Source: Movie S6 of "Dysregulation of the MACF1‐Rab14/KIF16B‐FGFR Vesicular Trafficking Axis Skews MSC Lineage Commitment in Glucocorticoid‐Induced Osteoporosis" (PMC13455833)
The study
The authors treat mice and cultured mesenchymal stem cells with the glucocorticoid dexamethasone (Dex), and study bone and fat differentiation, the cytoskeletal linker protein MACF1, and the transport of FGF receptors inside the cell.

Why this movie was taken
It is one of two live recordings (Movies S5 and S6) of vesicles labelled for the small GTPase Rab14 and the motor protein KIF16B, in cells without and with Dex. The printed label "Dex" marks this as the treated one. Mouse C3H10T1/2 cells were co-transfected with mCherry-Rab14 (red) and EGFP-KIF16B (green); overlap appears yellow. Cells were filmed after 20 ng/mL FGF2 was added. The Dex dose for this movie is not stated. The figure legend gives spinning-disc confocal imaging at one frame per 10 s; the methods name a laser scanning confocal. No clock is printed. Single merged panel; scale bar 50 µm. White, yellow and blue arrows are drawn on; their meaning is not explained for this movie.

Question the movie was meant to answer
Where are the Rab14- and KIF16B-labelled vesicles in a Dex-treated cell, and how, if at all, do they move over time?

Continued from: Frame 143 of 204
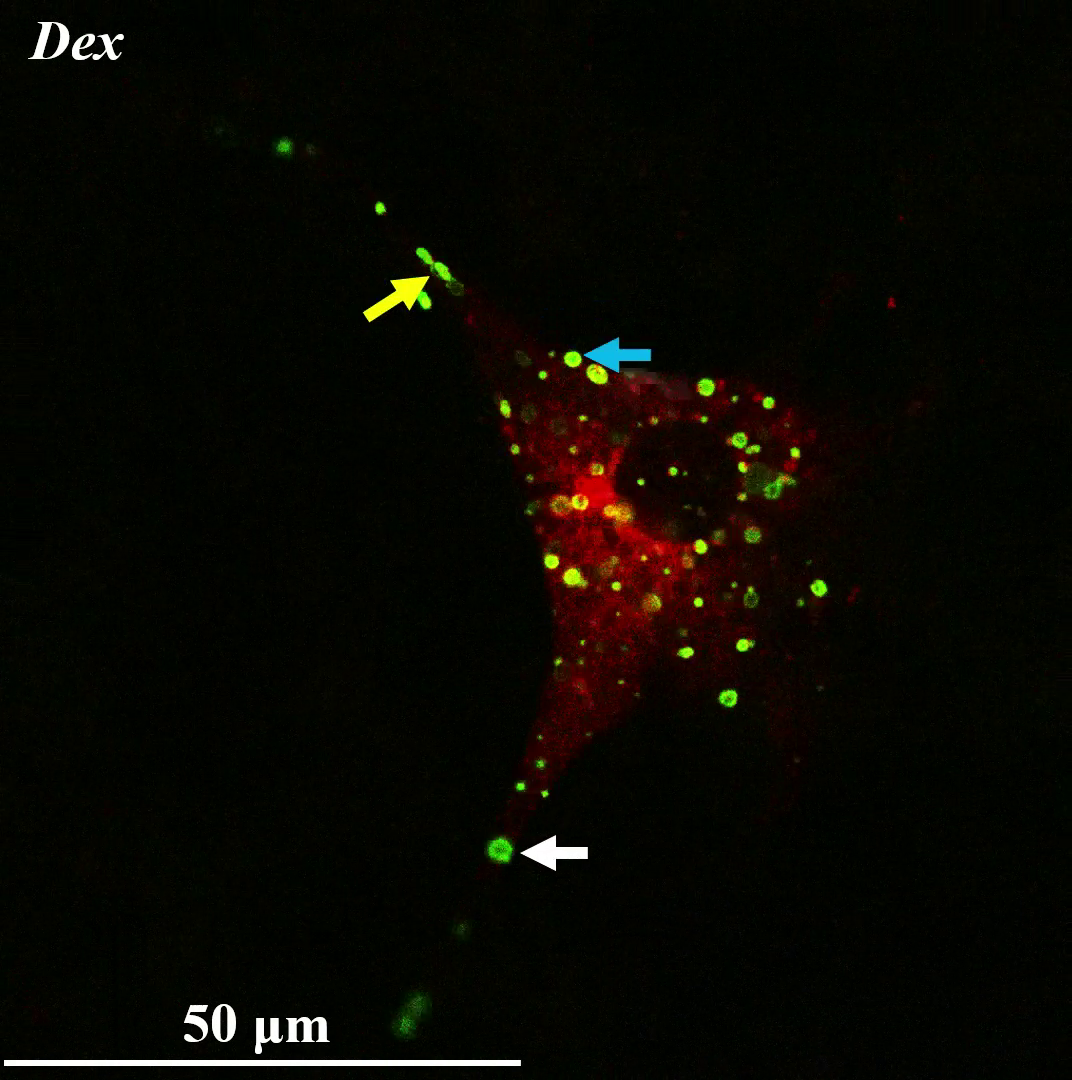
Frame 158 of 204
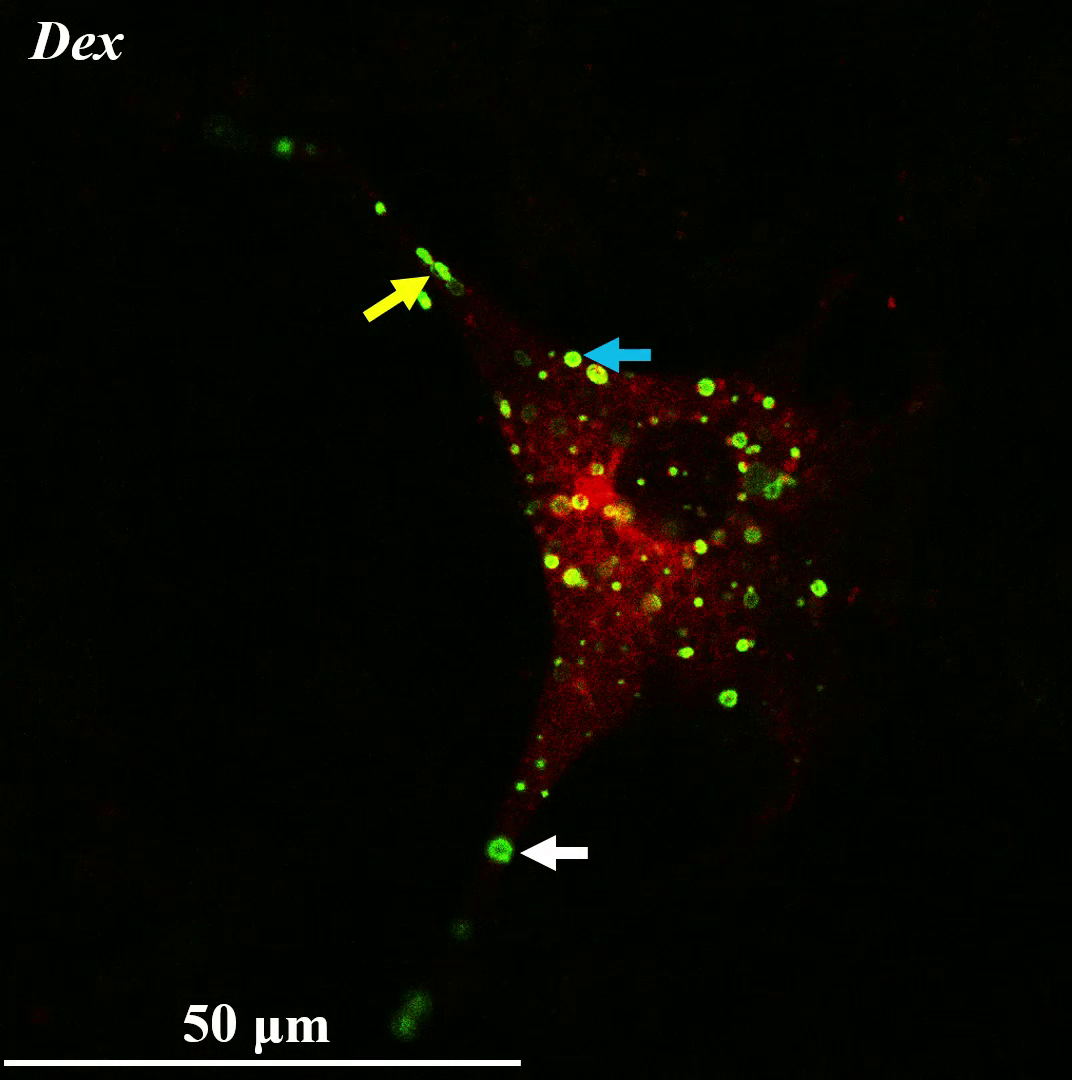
The cell shows no new transport over this interval: every KIF16B-bearing endosome keeps its place, shape and Rab14 overlap, including the elongated pair and dimmer rim at the yellow arrow. With no jitter even in the smallest bodies, this is most likely one held image. It cannot show whether that group is still separating or whether the tip pair beyond the white arrow is still retreating.

The Rab14-containing cytoplasm looks grainier and extends farther only because compression eases, so Rab14 has not spread. The clearer view shows faint Rab14 along the thin process past the yellow-arrowed group, so a continuous route toward its tip probably remains. Thin Rab14-containing extensions also leave the opposite side of the cell, yet carry few or no bright KIF16B bodies. Large carriers may therefore favour the two long processes, perhaps because these hold more microtubules, although the extensions may simply be too thin or out of focus.

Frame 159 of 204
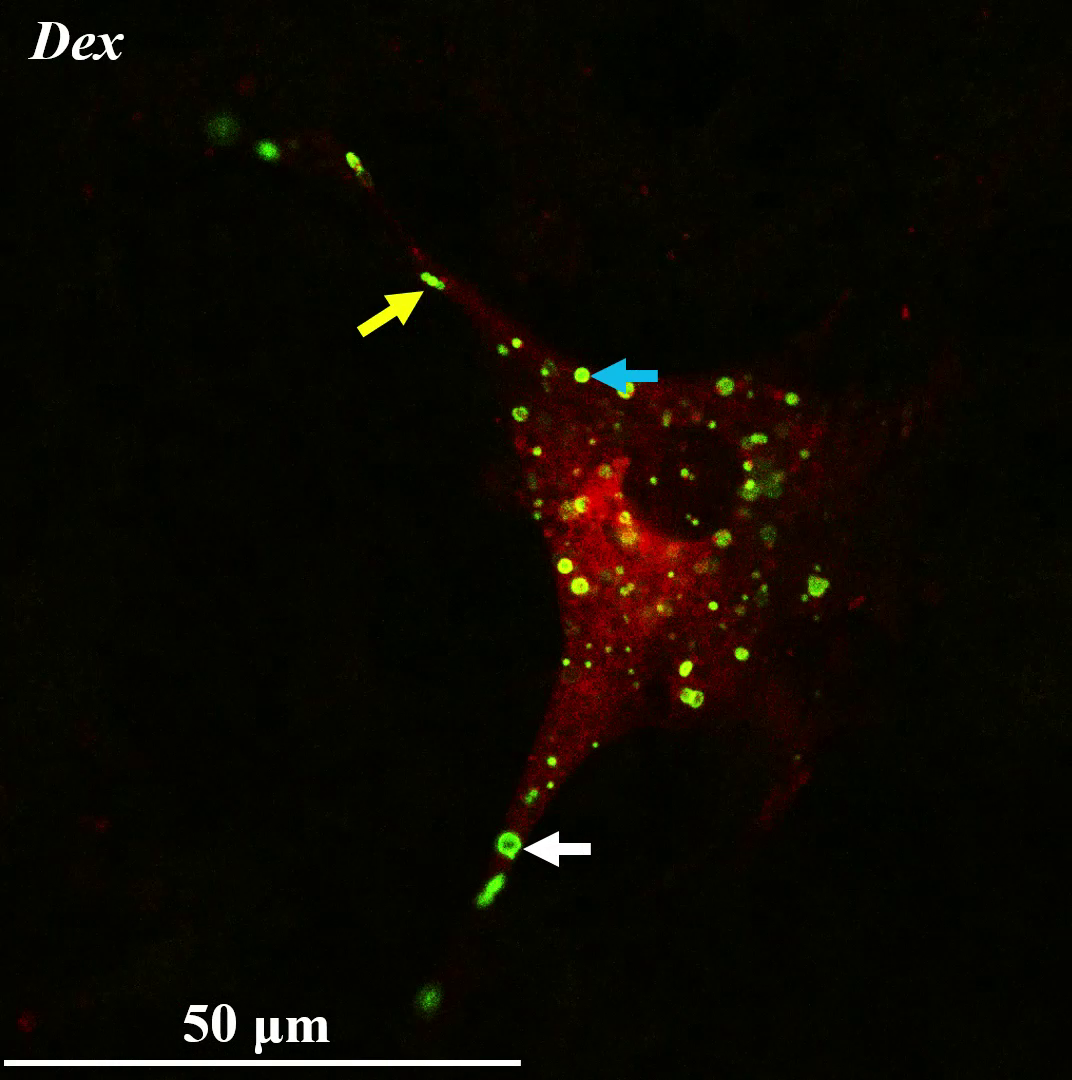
The cell moves its KIF16B-bearing endosomes both ways again, with outward movement most convincing in the thin process. The small body beyond the yellow arrow now lies about 5 µm farther out, elongated along the process with a dimmer body behind it, while the tip body shifts 1.5 µm outward. The yellow-arrowed group stays within 1–2 µm but has compacted into a short chain; the body beside it may have joined it, left focus or be hidden under the drawn arrow. Such divergence fits motor-driven transport, though a different body reaching the outer site is possible.

In the opposite process, the white-arrowed body retreats about 1 µm, but the next endosome appears 4–5 µm closer, brighter and elongated, with one tip body instead of two. One of the pair reaching it would have needed about 14 µm in a single step, so the pair more probably merged, overlapped or partly left focus. Uneven transport still explains this better than shortening alone.

Bodies over the nucleus shift 1–2 µm together, much like a background speck, so part is drift. Rab14 forms a broader perinuclear crescent and traces the thin process more clearly, but brighter tips suggest a focus change rather than recruitment.

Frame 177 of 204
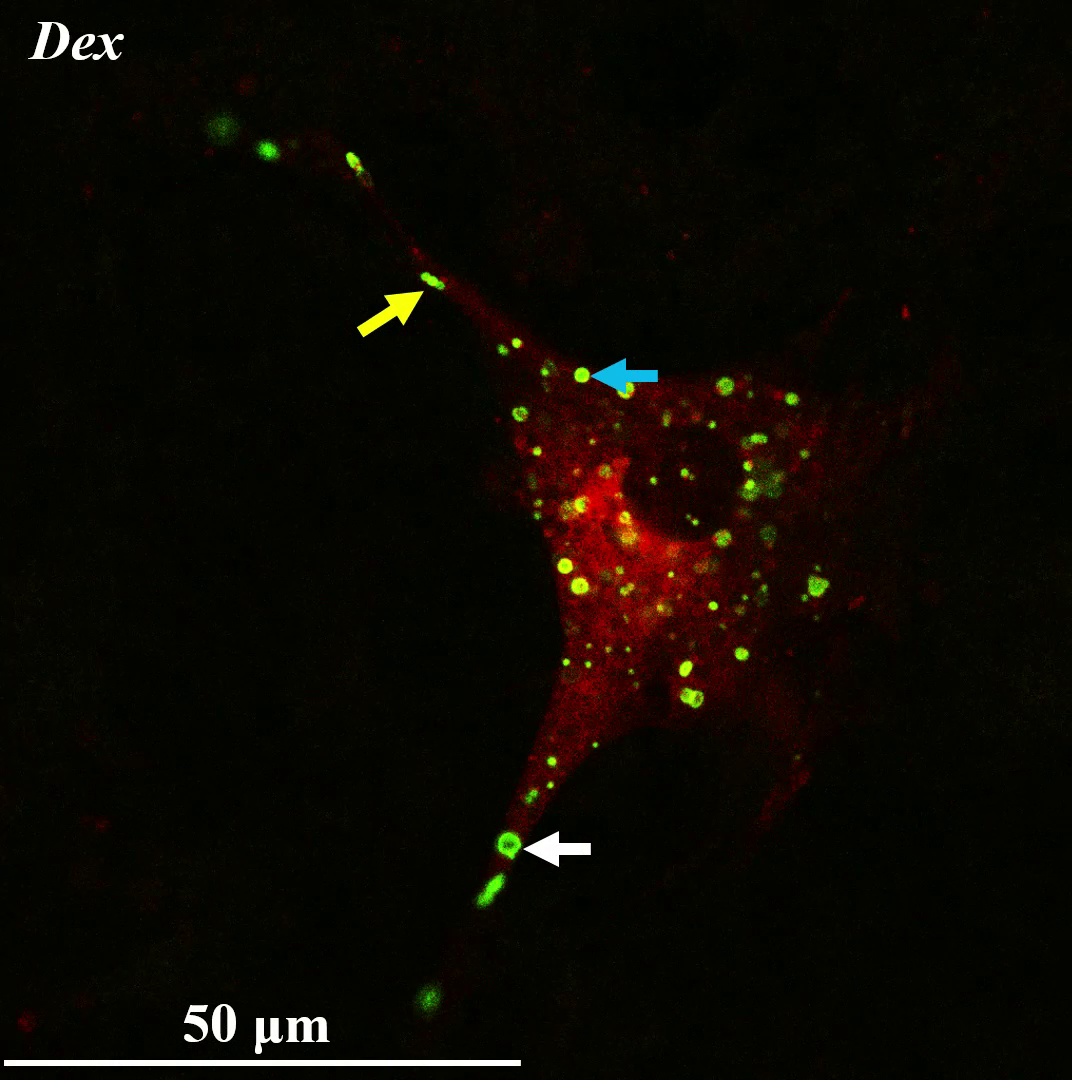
The cell shows no new transport: every KIF16B-bearing endosome, including the short chain at the yellow arrow and the elongated body beyond the white one, keeps its place, shape and Rab14 overlap. As before, even the smallest bodies do not jitter, so a held image is likelier than parked traffic.

Since frame 47, new positions have appeared every 16 movie frames, but the change expected at frame 175 has not come, so this may be the last recorded time point. If successive recordings are the stated 10 s apart, which is a guess, the earlier note that speed was unknowable can be softened. The roughly 5.5 µm outward shift at the yellow arrow would average about 0.6 µm/s. The 12.5 µm inward shift spans two intervals, because the opening image probably belongs inside it, and would also average about 0.6 µm/s. Purified KIF16B moves at about 0.8 µm/s and activated dynein at about 1.5 µm/s (PMC10662051), so both fit motor transport. The inward value also depends on the arrow marking the same body.

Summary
In this FGF2-treated C3H10T1/2 cell, Rab14 is concentrated beside the nucleus and KIF16B marks endosomes, many of them rimmed. In other work, active Rab14 binds KIF16B, which carries FGF receptors among other cargo (PMC10494930). The movie holds nine recorded images, the last from frame 159 to the end. The opening image is probably out of order: its carriers, background specks and perinuclear layout fit best between frames 95 and 111, so the apparent 4–5 µm outward shift at frame 47 is not a real run. In the reordered sequence the arrowed bodies move inward at 63. The yellow-arrowed one moves farther in at 79, about 5.5 µm out at 95, then about 12.5 µm in by 111 over two intervals, if the arrow marks one body. Inward shifts dominate at 127. At 143–159 the yellow-arrowed group elongates, separates and compacts, while a body beyond it appears about 5 µm farther out. From frame 47 to the end, the arrowed bodies come closer to the nucleus by roughly 4–7 (white), 11–12 (yellow) and 11–13 µm (blue). If each step is 10 s, which is a guess, the nine images span about 80 s.

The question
Largely answered for this one cell. Bodies carrying both labels lie mainly around the nucleus, while those in the processes are mostly KIF16B-dominated: Rab14 relative to KIF16B is about half as strong there. Movement is intermittent and uneven. It is mainly inward (63, 79, 111, 127), with some clear outward steps (95, 159). All three arrowed bodies end nearer the nucleus, and sustained delivery to the tips is not seen. In the companion untreated cell, labelled bodies instead crowd at the cell's ends, with stronger Rab14 overlap, and remain there. One cell per condition cannot attribute the difference to Dex. Process shortening, cell-body movement and 2–3 µm of drift contribute. Arrow identity, focus changes and coarse sampling limit tracking. The movie does not identify motors or show FGF receptor delivery.

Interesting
1. Neighbouring endosomes in one process move oppositely (frame 95). Opposed kinesin and dynein activity could explain this; KIF16B and dynein alone can reverse vesicles in vitro (PMC10662051). Moderately sure that transport is local; unsure of the motors. Test: faster imaging with labelled microtubules, plus acute dynein inhibition or KIF16B depletion, with and without Dex.

2. The yellow-arrowed body becomes ragged, then two elongated bodies, then a chain (127–159). This could be tubulation and fission, which motor tension supports on endosomes in other cells (PMC4021352), or clustered vesicles separating. Low confidence. Test: rapid z-stacks with a membrane marker and photoactivation of one endosome.

3. Rab14 overlap is stronger near the nucleus than in the processes. Carriers may shed Rab14 as they leave, or the peripheral ones may be a different class. The pattern recurs in every image, but thick Rab14-filled cytoplasm and overexpression could exaggerate it. Test: stain the endogenous proteins with early, recycling and late endosome markers, and measure rim Rab14 against a cytosolic mCherry control.

